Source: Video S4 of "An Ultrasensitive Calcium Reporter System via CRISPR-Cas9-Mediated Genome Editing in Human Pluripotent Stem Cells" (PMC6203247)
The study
The authors inserted GCaMP6s, a genetically encoded calcium sensor, at the AAVS1 safe harbor locus of H9 human embryonic stem cells. They differentiated the knockin cells into cardiomyocytes and tested whether the sensor can be used to characterise how these cells function, with and without drug.

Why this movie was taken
It belongs to a set of paired bright-field and fluorescence videos at 0, 1 and 10 μM isoprenaline, a non-selective β-adrenoreceptor agonist. This is the fluorescence video at 1 μM; the dose is inferred from file order, as no label in the frames gives it. Green is GCaMP6s, brighter when intracellular calcium rises. Single panel with black side borders. The printed clock (hours:minutes:seconds:frames) runs from 0 to 12 s plus 15 frames, about 12.6 s if 25 frames per second. Some frames are repeats. No scale bar is drawn.

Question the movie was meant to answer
Does the calcium signal of cardiomyocytes in isoprenaline change over time, and if so how strongly, how often and where in the field?

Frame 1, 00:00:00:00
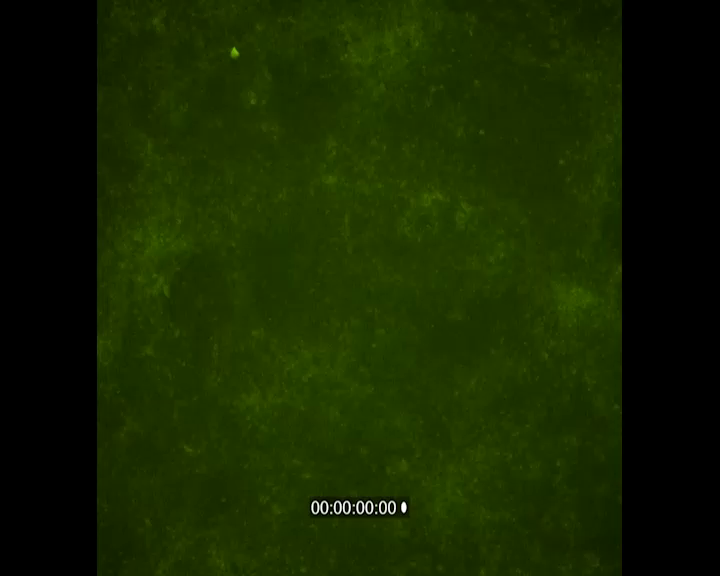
The culture is a sheet of cardiomyocytes derived from human embryonic stem cells, each expected to carry GCaMP6s at AAVS1. In such cells, an action potential opens L-type calcium channels. The calcium that enters triggers further release from the sarcoplasmic reticulum through ryanodine receptors, and the myofilaments contract. SERCA and the sodium-calcium exchanger then clear the cytosol, while gap junctions can pass excitation between neighbours so that a sheet fires together. GCaMP6s brightens as its calmodulin domain binds calcium, but it releases calcium slowly, so it blunts and prolongs fast transients.

Isoprenaline, probably at 1 μM here, should act through β-receptors, cAMP and PKA to speed pacemaking, increase calcium entry and hasten reuptake by relieving phospholamban's brake on SERCA. The movie tests whether the reporter reveals that rhythm.

At this moment the sheet looks as if it is between beats: GCaMP6s is dim almost everywhere, with weak, patchy signal that probably reflects uneven cell thickness or sensor level as much as calcium. One small, compact body stands out near the upper edge; it may be a rounded or dying cell with high calcium, or simply debris. A single frame gives no baseline, so diastole remains a guess until the signal rises.

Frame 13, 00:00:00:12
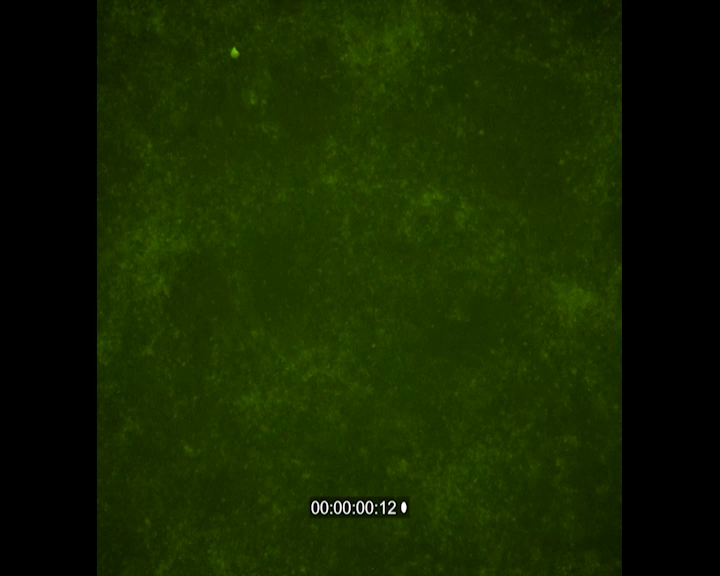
The sheet rests for about half a second, assuming 25 frames per second, and is still clearing the last of an earlier calcium load. No patch flashes, but GCaMP6s drifts down by about 2% over cell-covered tissue, while a large dark area and the compact body hardly change. That difference points to the tail of a transient that began before the movie did rather than to a loss of illumination.

This fits late diastole, with SERCA and the sodium-calcium exchanger probably bringing cytosolic calcium to its floor while pacemaker currents bring some cells toward threshold. It does not prove it, since the drift is small. GCaMP6s is slow to dim, so a full-sized transient in this window should not have been missed. If the sheet is beating and the clock runs in real time, the pause between transients lasts at least half a second here, even with β-adrenergic drive. The brighter patches hold their positions and pattern, so no contraction tugs visibly on the cells, and the unchanging patchiness strengthens the view that it reflects cell thickness or sensor level.

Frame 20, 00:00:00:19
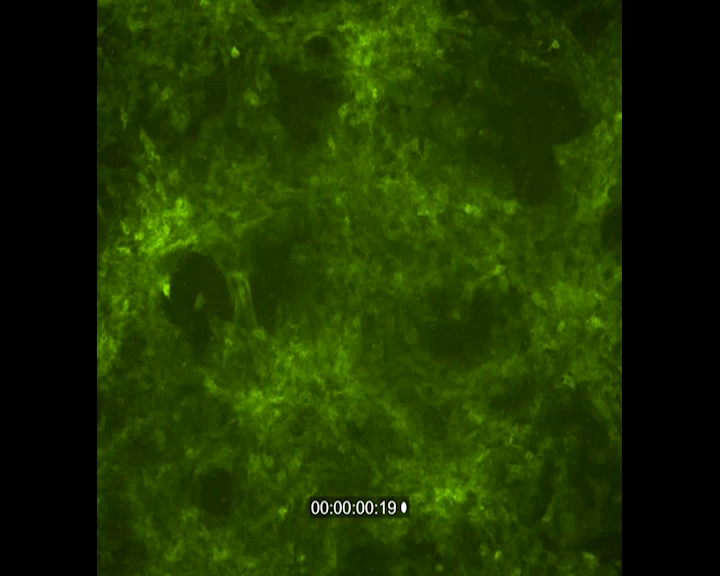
The sheet fires: cardiomyocytes across the whole field raise their calcium nearly together, confirming that the preceding quiet was diastole. GCaMP6s starts to climb at clock 13, is strong by 16 and brighter still at 19, so the rise lasts at least a quarter of a second at 25 frames per second. Release from the sarcoplasmic reticulum probably begins faster, with sensor kinetics stretching the upstroke. The spread is fast but not instantaneous: at 13 the cells beside the dark oval and near the upper edge have reached nearly a quarter of their own peak, while patches near the lower edge and on the far side from the oval have reached about a tenth. Scaled this way, brightness does not explain the order, which implies a lag of roughly 0.05 s, far faster than diffusing calcium and consistent with electrical spread through gap junctions.

The rise exposes sharply bounded areas that stay dark. In bright-field videos of the same field these are smooth openings in the textured sheet, so they are most likely gaps. A strand of elongated cells between two of them lights up with the sheet and may help carry excitation. The areas were barely distinguishable at rest, so much of the resting glow was background. The compact body near the upper edge hardly changes, favouring debris or a dead cell.

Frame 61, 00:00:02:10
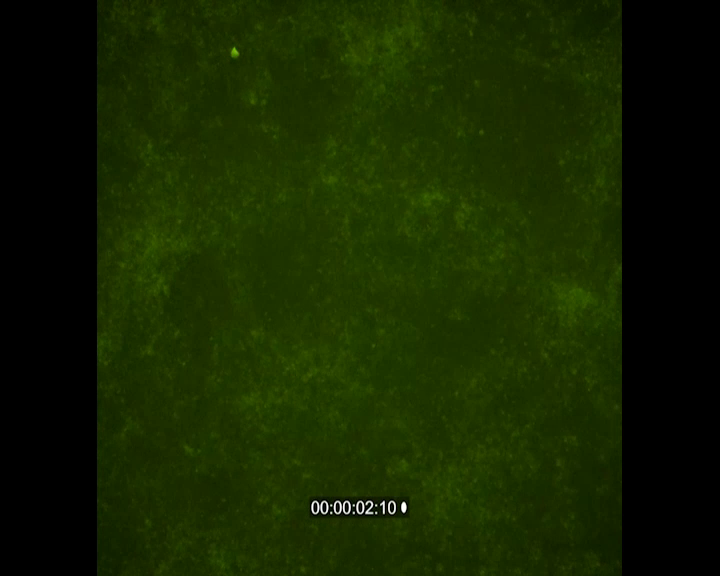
The sheet relaxes back to diastole, as the cardiomyocytes clear the calcium they released. GCaMP6s stays near its peak until about clock 01:01, then falls most of the way by 01:21, leaving a faint tail that is almost gone at 02:10. At 25 frames per second, this is a plateau of about a quarter of a second, a main fall of about 0.8 s, and a transient lasting roughly 1.5 s or more. SERCA and the sodium-calcium exchanger probably do the clearing, but slow calcium release from GCaMP6s could set much of this decay, so it cannot show whether isoprenaline hastened reuptake.

Patches across the field dim together, including the strand and a small cell inside the dark oval area, so that area is not wholly silent. The compact body near the upper edge stays bright, supporting debris or a dead cell.

No second transient has followed for about 1.9 s after the upstroke, so this interval implies fewer than about 32 beats per minute, slow for β-adrenergic drive. Without the untreated culture, this does not show that the drug failed.

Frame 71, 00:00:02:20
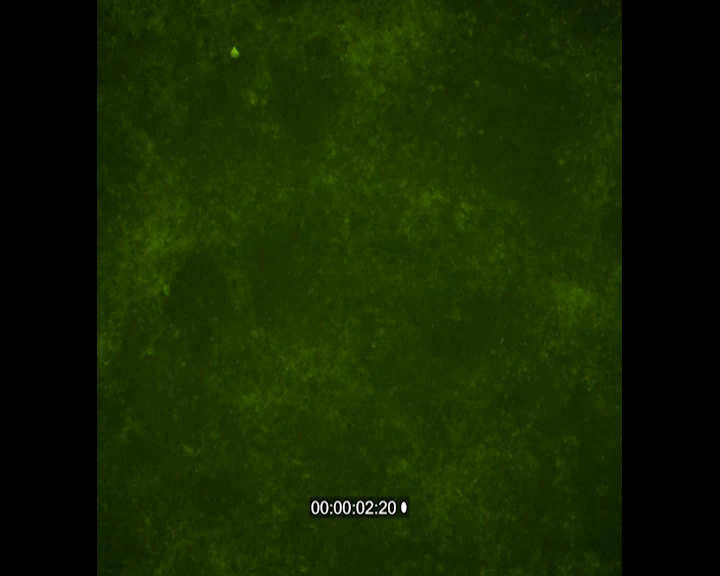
The sheet appears to be starting its second beat: after staying in diastole until clock 02:17, cardiomyocytes in several separate patches begin to raise their calcium. At 02:18 GCaMP6s is slightly brighter in the cells around the dark oval area, in the strand beside it and near the upper edge, where it reaches about 7% of the first beat's rise; the patches near the lower edge and across from the oval have barely moved. The oval's boundary reappears as its surroundings brighten, as it did in the first beat. The same image is held through 02:20, so its persistence proves nothing, but the step exceeds the change between resting images and has the spatial order of the first upstroke, which favours a true onset over flicker.

Pacemaker currents have probably brought some cells to threshold, with L-type entry now triggering sarcoplasmic reticulum release. If this rise develops into a full transient, the two onsets are about 2.2 s apart at 25 frames per second, roughly 27 beats per minute. One interval cannot show whether the rhythm is regular or what isoprenaline has done to it.

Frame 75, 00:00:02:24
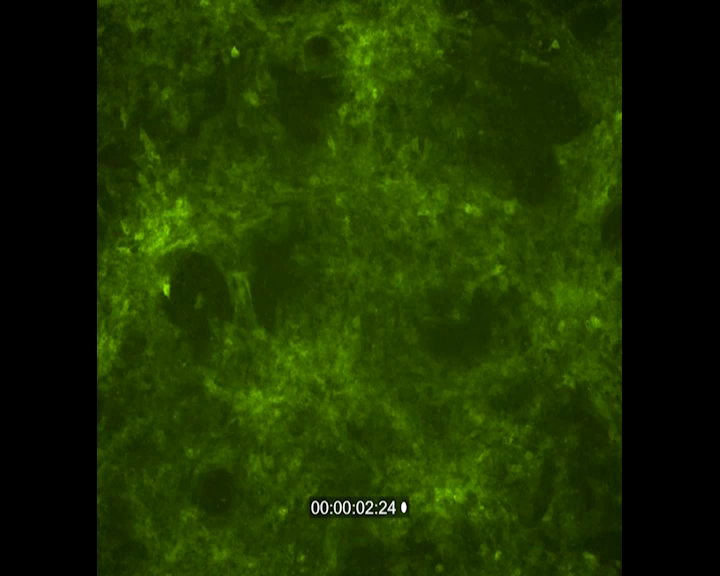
The sheet has nearly completed the upstroke of its second beat, so the faint rise from clock 02:18 was a true onset and cardiomyocytes across the field are again releasing stored calcium. GCaMP6s jumps by 02:21 to roughly half its peak and by 02:24, about a quarter of a second after onset, is close to the top, much as in the first beat. Each image is held for about three frames, so the rise cannot be timed to a single frame.

The order of the first beat repeats: at 02:21 the cells around the oval, the strand and the patch near the upper edge are further through their own rise than the patch near the lower edge and the tissue across from the oval, consistent with excitation spreading quickly through gap junctions. The strand and the small cell inside the dark oval area also take part again, the small cell with a delay, while the oval itself and the other sharply bounded areas stay dark. Their silence on both beats fits gaps rather than excitable cells that missed one beat.

The onset interval of about 2.2 s, or 27 beats per minute, now stands, though one interval still cannot establish regularity or a drug effect.

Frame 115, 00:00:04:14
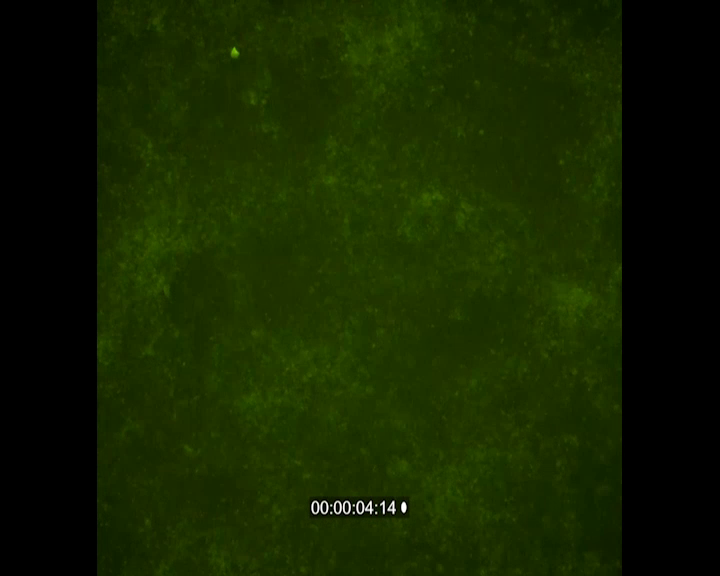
The sheet returns to diastole after its second beat, with cardiomyocytes across the field clearing calcium on nearly the same schedule as before. GCaMP6s is still strong, slightly above its 02:24 level, at clock 03:06, about half a second after onset. It is falling by 03:12, has lost most of its signal by 03:19 and leaves only a faint tail at 04:01, nearly gone by 04:14. The first transient also held for about half a second and was mostly over by 1.3 s, so release and removal look reproducible from beat to beat.

Most patches dim together, and the strand fades with them, with about half of the rise left at 03:12. Three isolated or edge cells fall later: the bright cell on the rim of the dark oval, the small cell inside it and a compact cell near the upper edge still hold 60 to 65% of their own rise then. These cells probably have longer transients or, for the brightest, a sensor nearer saturation, rather than just a brighter start.

No third beat has begun 1.8 s after the second onset. A steady 2.2 s rhythm would put it near 04:23, a test of regularity still to come.

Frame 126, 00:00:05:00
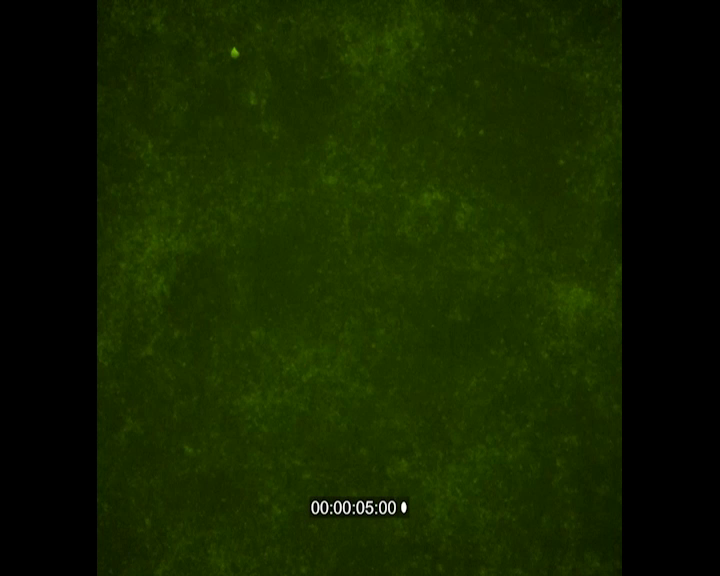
The sheet is still in diastole, and its third beat is due. GCaMP6s shows no sustained rise through clock 05:00, either around the dark oval area or in the patch near the upper edge, two places where the faint start of the second beat appeared. The small differences between frames are no larger than flicker, and the last trace of the second transient has settled into the resting patchiness.

At 25 frames per second, 2.28 s have passed since the second onset was seen, against 2.2 s between the first two. Each image is held for two or three frames, so a difference of two frames cannot be resolved and does not show an irregular rhythm. Pacemaker cells need not reach threshold at exactly the same time each cycle, and small beat-to-beat variation is common in stem-cell-derived cardiomyocytes. This interval is now at most about 26 beats per minute, giving no sign that the rate is climbing.

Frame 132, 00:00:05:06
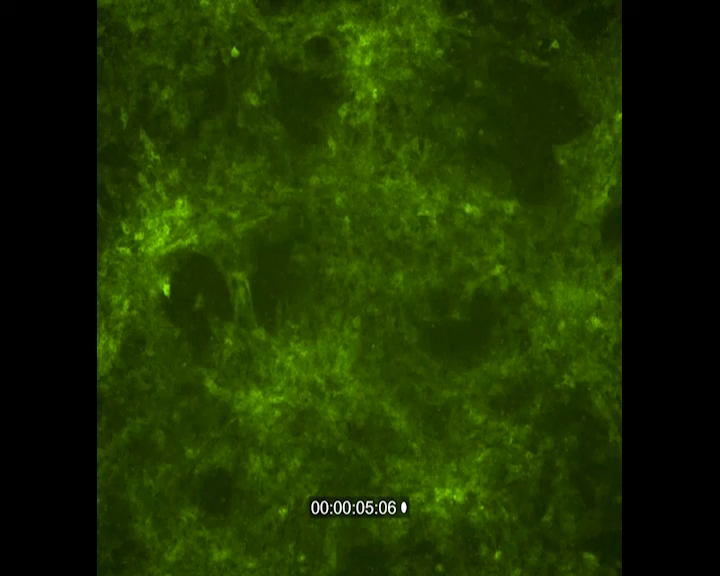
The sheet fires its third beat on time: cardiomyocytes across the field are again releasing stored calcium nearly together. GCaMP6s is first seen rising at clock 05:01, is strong by 05:04 and brighter still at 05:06, an upstroke of at least 0.2 s, similar to the earlier ones.

At 05:01 the rise is already well under way, about a quarter of the full change, so the beat began slightly before that image. Timed at half-rise, the interval is about 2.28 s at 25 frames per second, or 26 beats per minute, against 2.23 s before. That gap is shorter than the time each image is held, so the rhythm is regular within the resolution, with no acceleration.

At 05:01 the cells around the dark oval and near the upper edge have made about a fifth of their own rise, whereas the patch near the lower edge and tissue across from the oval have made little more than a tenth. Scaled to each patch's own peak, the order cannot be due to brightness, and it repeats that of the first two beats. Excitation therefore probably enters from the oval and upper-edge side and crosses the field in roughly 0.05 s, though a pacemaker outside the field would look the same. The sharply bounded areas stay dark for a third beat, as gaps would.

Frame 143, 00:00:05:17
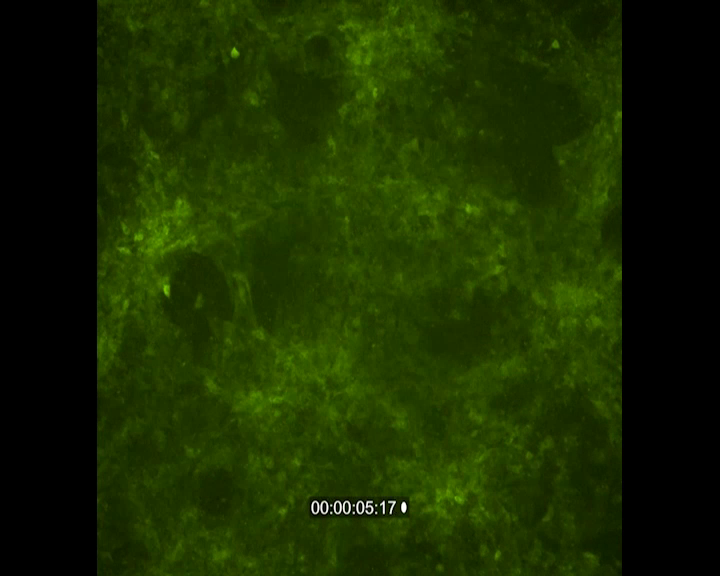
The cardiomyocytes pass from the peak of their third beat into early relaxation, as calcium removal overtakes release from the sarcoplasmic reticulum. GCaMP6s stays close to its peak until about clock 05:11, weakens slightly by 05:13 to 05:15 and is clearly lower by 05:17, about 0.64 s after onset at 25 frames per second. The first two transients also held for about half a second before falling, so the calcium cycle is keeping its shape, with no visible shortening over three beats. A slow sensor could still mask modest changes in reuptake.

The patches around the dark oval, in the strand and near the lower edge are down to about 60% of their own rise by 05:17. The small cell inside the oval and the compact cell near the upper edge still hold almost three quarters. The small cell also rose late, so its whole transient is delayed or prolonged; a weakly coupled cell with slower calcium handling would behave this way. Considerable signal remains across the sheet, so diastole has not yet returned.

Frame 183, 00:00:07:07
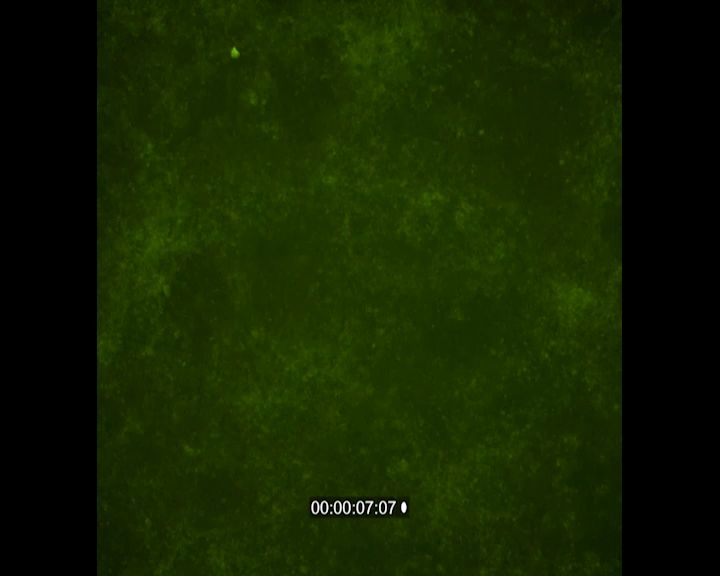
The sheet completes its third relaxation and then appears to start a fourth beat. Cardiomyocytes across the field clear calcium together: GCaMP6s is weaker by clock 05:24, has lost most of its signal by 06:05 (about 1.2 s after onset at 25 frames per second), and is near rest by 06:19. This matches the second beat, so removal shows no sign of speeding up.

The small cell inside the dark oval trails the sheet, holding about half of its rise at 05:23 when its neighbours hold a third, yet it fades almost completely by 06:19. It therefore has a late or slow transient rather than a high resting signal. The compact cell near the upper edge, on the opposite side from the steady bright body, cycles and trails in the same way, while the steady body still looks like debris or a dead cell.

At 07:06 GCaMP6s turns slightly upward after a steady decline, and the oval's boundary and the bright cell on its rim become a little clearer. The change is only about 4% of a full rise, so it needs a sustained climb to confirm it; an onset here would give an interval of 2.2 s, within the earlier range.

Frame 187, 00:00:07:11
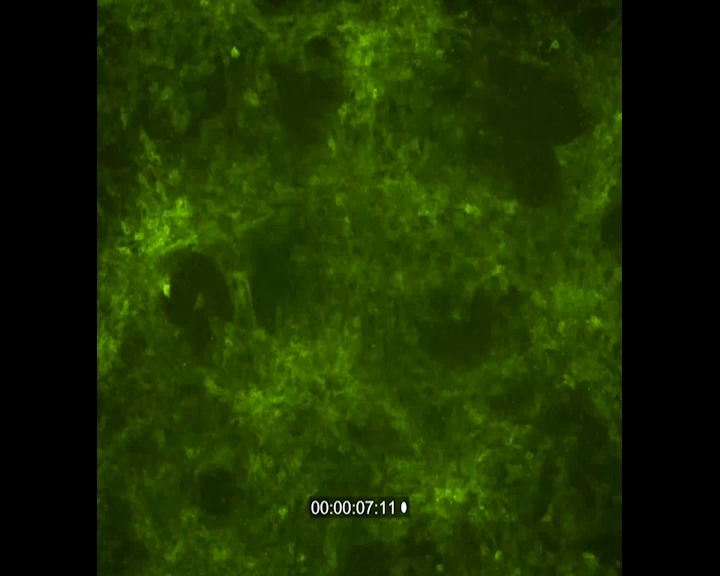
The sheet fires its fourth beat, so the faint change at clock 07:06 was its onset: cardiomyocytes across the field are again raising cytosolic calcium, most likely through L-type entry and sarcoplasmic reticulum release. GCaMP6s is barely above rest through 07:08, jumps across the field by 07:09 and is much brighter at 07:11.

Timed at half-rise, the interval is about 2.26 s at 25 frames per second, between the earlier 2.23 and 2.28 s. Three intervals now give a regular 26 to 27 beats per minute, without progressive acceleration. The drug's effect still needs the untreated culture for comparison.

The patch near the lower edge is already bright at 07:09, but it has made about 40% of its own rise while the cells around the dark oval and near the upper edge have made half. It therefore still fires slightly later, as in the earlier beats. The small cell inside the oval and the compact cycling cell near the upper edge are later again, at about a third of their rise. Because each is scaled to its own peak, weak signal does not explain the lag; thin coupling to the sheet or slower release could. The steady body hardly changes.

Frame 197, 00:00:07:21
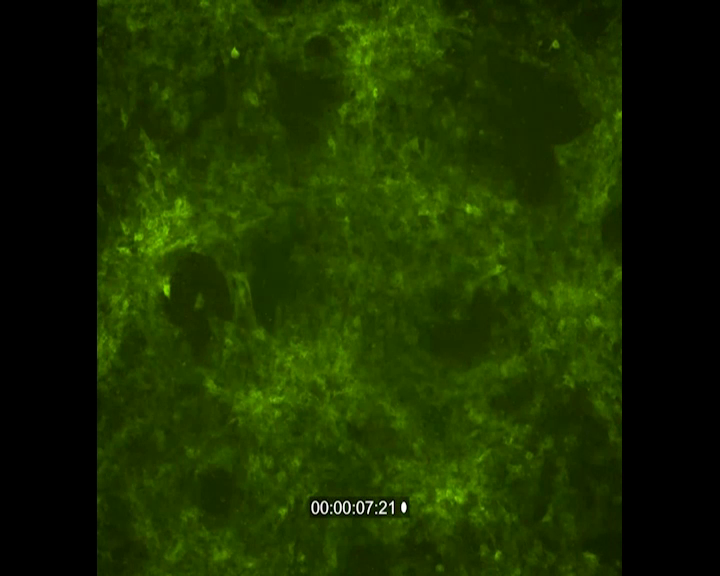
The cardiomyocytes hold their fourth transient near its peak and are just tipping into relaxation, as calcium removal begins to outpace release from the sarcoplasmic reticulum. GCaMP6s stays close to peak from about clock 07:13 to 07:18, with only small fluctuations, and is modestly weaker by 07:21, roughly 0.6 s after onset at 25 frames per second. The earlier beats also turned downward about half a second after onset, so the plateau is not visibly shortening. GCaMP6s kinetics probably prolong it, so a modest change in SERCA activity could still be hidden.

The cells around the dark oval, in the strand and near the lower edge soften together. The small cell inside the oval, late to rise in this beat, is at its peak by 07:17 and begins to soften with the others by 07:21.

Contraction is barely visible by eye at this scale, but the cells do shift by a small fraction of their width between upstroke and relaxation. The second and third beats moved them in the same local pattern, without displacing the sheet as a whole, as expected when a coupled layer contracts against its substrate. This view still says little about contraction force.

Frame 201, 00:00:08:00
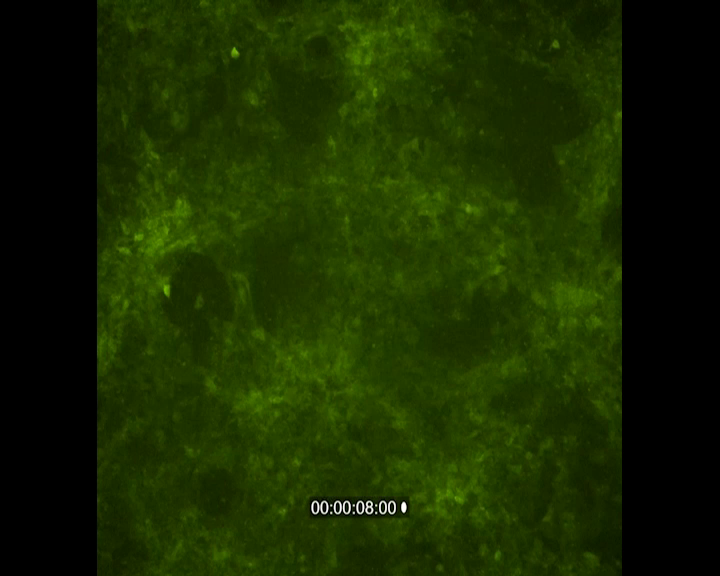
The cardiomyocytes move from the plateau of their fourth transient into its main fall, as removal by SERCA and the sodium-calcium exchanger probably now clearly outpaces release. GCaMP6s drops to about two thirds of its rise by clock 07:22, is held at that image through 07:24 and is down to about half by 08:00, roughly 0.75 s after onset at 25 frames per second. The uneven steps come from repeated frames rather than from pauses in calcium clearance. The third beat was also clearly falling by about 0.64 s, so relaxation shows no visible shortening or prolongation.

The patches around the dark oval, in the strand and near the lower edge dim together. The compact cycling cell near the upper edge and the small cell inside the oval soften too but lag, each keeping about 60% of its own rise at 08:00. The lag is measured against each cell's own peak, so dark surroundings do not create it; slower clearance or a delayed start could. The steady body barely changes, which argues against a loss of illumination. Considerable signal remains, so the sheet is not yet in diastole.

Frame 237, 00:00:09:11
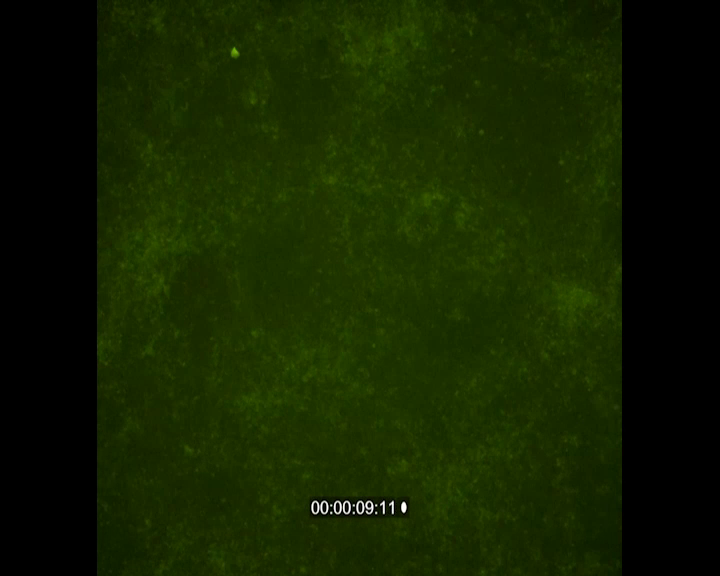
The cardiomyocytes finish clearing the calcium of their fourth beat, and the sheet returns to diastole. GCaMP6s drops steeply through clock 08:06 and has lost most of its signal by 08:12, about 1.2 s after onset at 25 frames per second, the same point reached in the third beat. A faint tail at 08:18 is nearly gone by 08:24. The fall slows as it nears rest, as expected when removal weakens along with the calcium left to remove, though slow unbinding from GCaMP6s would give a similar tail.

The small cell inside the dark oval keeps trailing: it holds about 40% of its own rise at 08:06 and 16% at 08:18, when most patches hold 30% and 8%, before it too is lost by 08:24. The compact cycling cell near the upper edge matches it. Both looked faint only because their signals are small, so a delayed or slower clearance in these two cells stands.

No fifth beat is evident by 09:11, about 2.2 s after onset. Earlier intervals of 2.2 to 2.3 s would place it between about 09:11 and 09:14, so the sheet is not late.

